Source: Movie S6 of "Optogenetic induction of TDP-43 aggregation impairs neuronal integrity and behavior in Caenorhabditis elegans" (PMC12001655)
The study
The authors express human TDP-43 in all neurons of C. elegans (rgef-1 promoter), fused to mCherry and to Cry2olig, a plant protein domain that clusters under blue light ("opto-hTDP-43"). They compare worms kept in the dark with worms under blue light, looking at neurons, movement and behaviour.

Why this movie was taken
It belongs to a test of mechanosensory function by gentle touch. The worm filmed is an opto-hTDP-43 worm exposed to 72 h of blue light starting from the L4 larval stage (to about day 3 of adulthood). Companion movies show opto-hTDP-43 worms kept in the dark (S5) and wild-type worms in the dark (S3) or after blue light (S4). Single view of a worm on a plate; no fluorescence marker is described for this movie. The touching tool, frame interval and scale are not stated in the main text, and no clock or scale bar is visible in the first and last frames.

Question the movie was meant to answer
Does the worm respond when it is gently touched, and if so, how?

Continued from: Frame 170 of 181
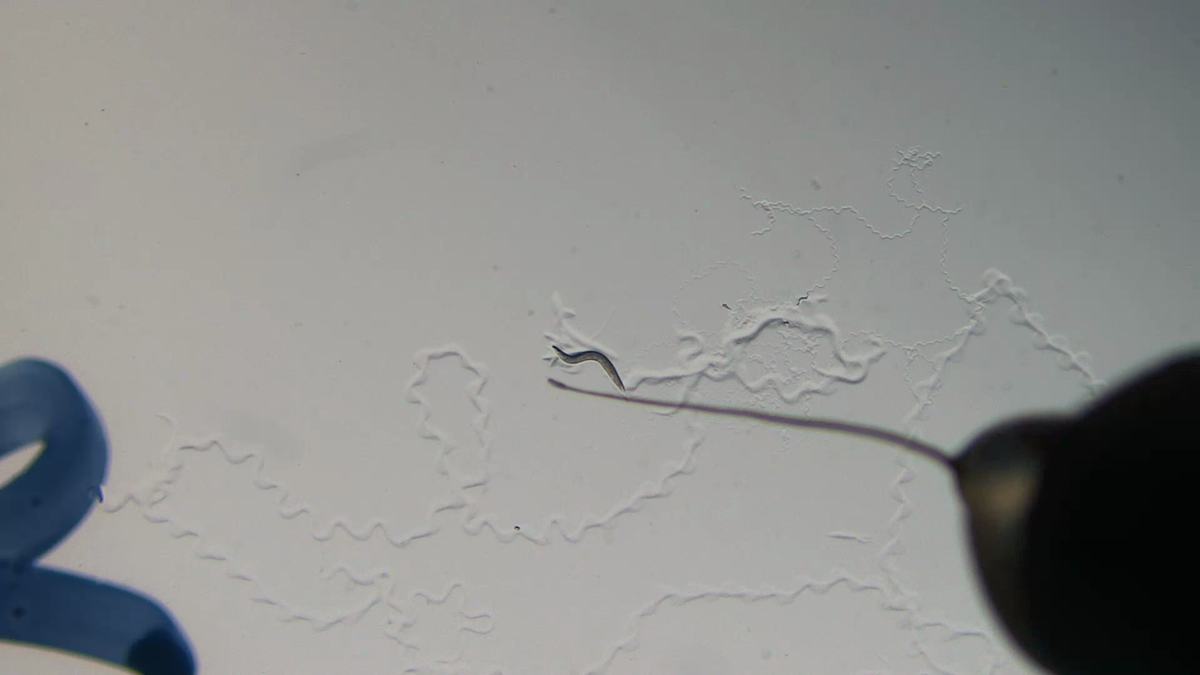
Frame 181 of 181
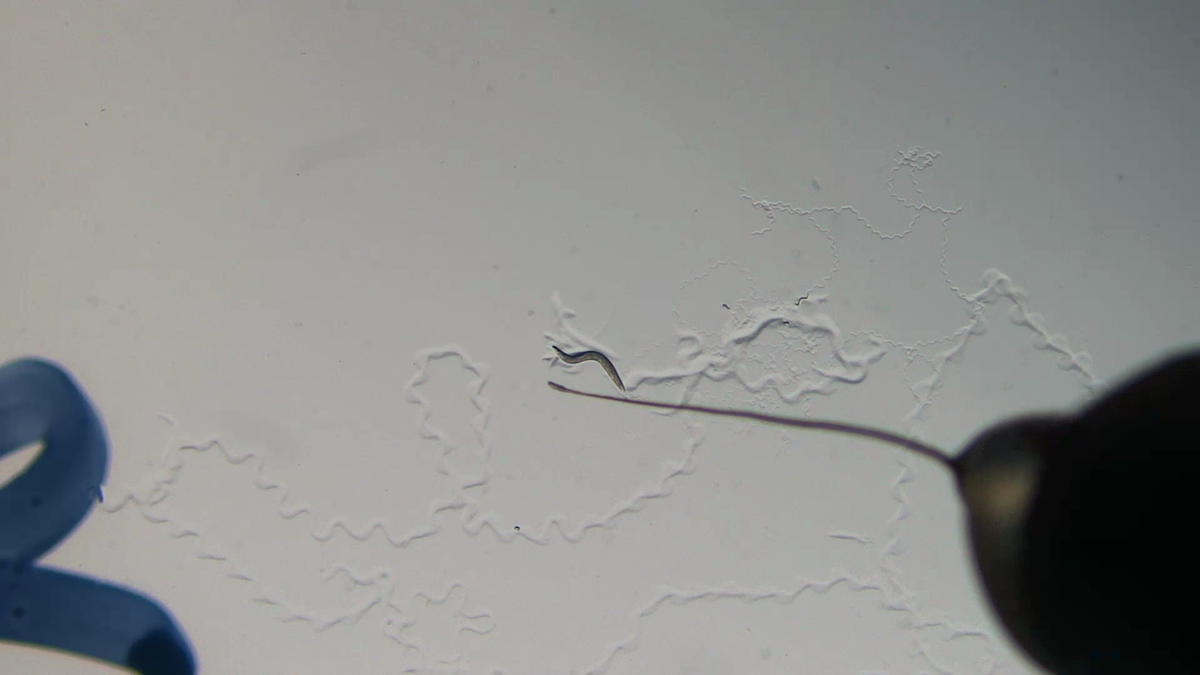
The worm's motor circuit ends the movie as it began, without visible output. Both body ends and the shallow S-shaped bend hold their places, with no head sweep, backing or forward run. The hair barely moves and still lies next to the groove end, the tentative tail, without denting or pushing it, so a second effective touch of PLM is never clearly delivered.

The answer therefore rests on one definite contact, the stroke that swept over both halves of the body, bent and dragged it, and was then released, after which no escape followed. That supports a failed touch response, but the worm also never crawled spontaneously, so the touch receptor neurons cannot be singled out. Clustered opto-hTDP-43 could be impairing sensory, command or motor neurons together, which is plausible with pan-neuronal expression, though no clusters are visible here and death is not excluded. Attributing the failure to clustering depends on the dark opto-hTDP-43 and blue-light wild-type controls.

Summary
In wild-type worms, gentle touch opens MEC-4/MEC-10 channels. ALM and AVM then favour backing through AVD/AVA, PLM favours forward escape through PVC/AVB, and motor neurons pass the drive to body-wall muscle. This movie shows no visible output from that pathway. Times are in frames because the interval is not stated; every sixth frame is a repeat, so if the film plays in real time at 30 frames per second it lasts about 6 s.

The adult lies still before contact (frames 1–42). From about frame 44 to 65 the hair pushes the middle of the trunk aside by 1–1.5% of a body length. Its two crossing points then part: one runs off the groove end by about frame 76, and the other slides to within a fifth of a body length of the scuffed end by 90. During frames 84–90 the hair deepens the bend there and drags the whole worm by 2–3% of its length. The drag stops at lift-off (90–92). The dented bend then eases back smoothly by about 1% of a body length, mostly within some 40 frames, without any wave. The worm stays put through the unloaded period (93–147). The hair later comes up to the end meeting the groove (about 158–160, and again 170–181) without pushing it. Head and tail are unresolved throughout.

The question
The movie answers it largely for this worm: it makes no visible escape response to one definite touch. The hair moved the body, so contact is not in doubt, and it passed over both halves, so competition at mid-body is a poor excuse. In this assay, hand-applied hairs usually deliver more than enough force for a wild-type response (PMC5438190), though the force here is unmeasured. Frames 93–131 show no delayed escape. The approaches at 158–181 are not a proven second touch.

The companion movies show what a response looks like: the opto-hTDP-43 worm kept in the dark (S5) bends and travels about three-quarters of a body length after its touch, and the wild-type worms in the dark (S3) and after blue light (S4) also bend and move. This supports an effect of light on the opto-hTDP-43 worm, but each movie shows one worm and the touches differ.

It does not show that touch sensation is lost. The adult also never crawls spontaneously, so sensory, interneuron, motor or muscle failure, quiescence or death could explain the result. A motor fault is plausible: other worms expressing human TDP-43 in all neurons crawl poorly and show early paralysis (PMC10163325). No clusters are visible here.

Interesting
1. A larva near the adult crawls about a third of an adult body length between frames 1 and 181, extending its fine track. Conditions therefore permit crawling while the adult stays still. If it is transgenic progeny, age or cumulative exposure may matter. Confidence is high for the movement and low for the explanation; genotype the larvae and track staged animals in light and dark.

2. Fan-like scuffs surround one body end already in frame 1. They could mean that head movement outlasted trunk propulsion, but the hair leaves similar straight marks in this movie and in S5, so earlier strokes are at least as likely a cause. Confidence in uneven motor decline is very low. Film continuously from L4 and image calcium in head and ventral-cord motor neurons.

3. The bend made by the hair relaxes slowly and only partly. This looks like passive recoil of a body held by the water film, with little active muscle drive, although low steady tone would not be seen. Confidence is moderate that the shape change is passive and low about tone. Muscle calcium imaging, direct optogenetic muscle activation, a harsh prod and pharyngeal-pumping checks would separate muscle failure, lost neural drive and death; repeating the touch on a freshly killed worm would give the purely passive recoil.

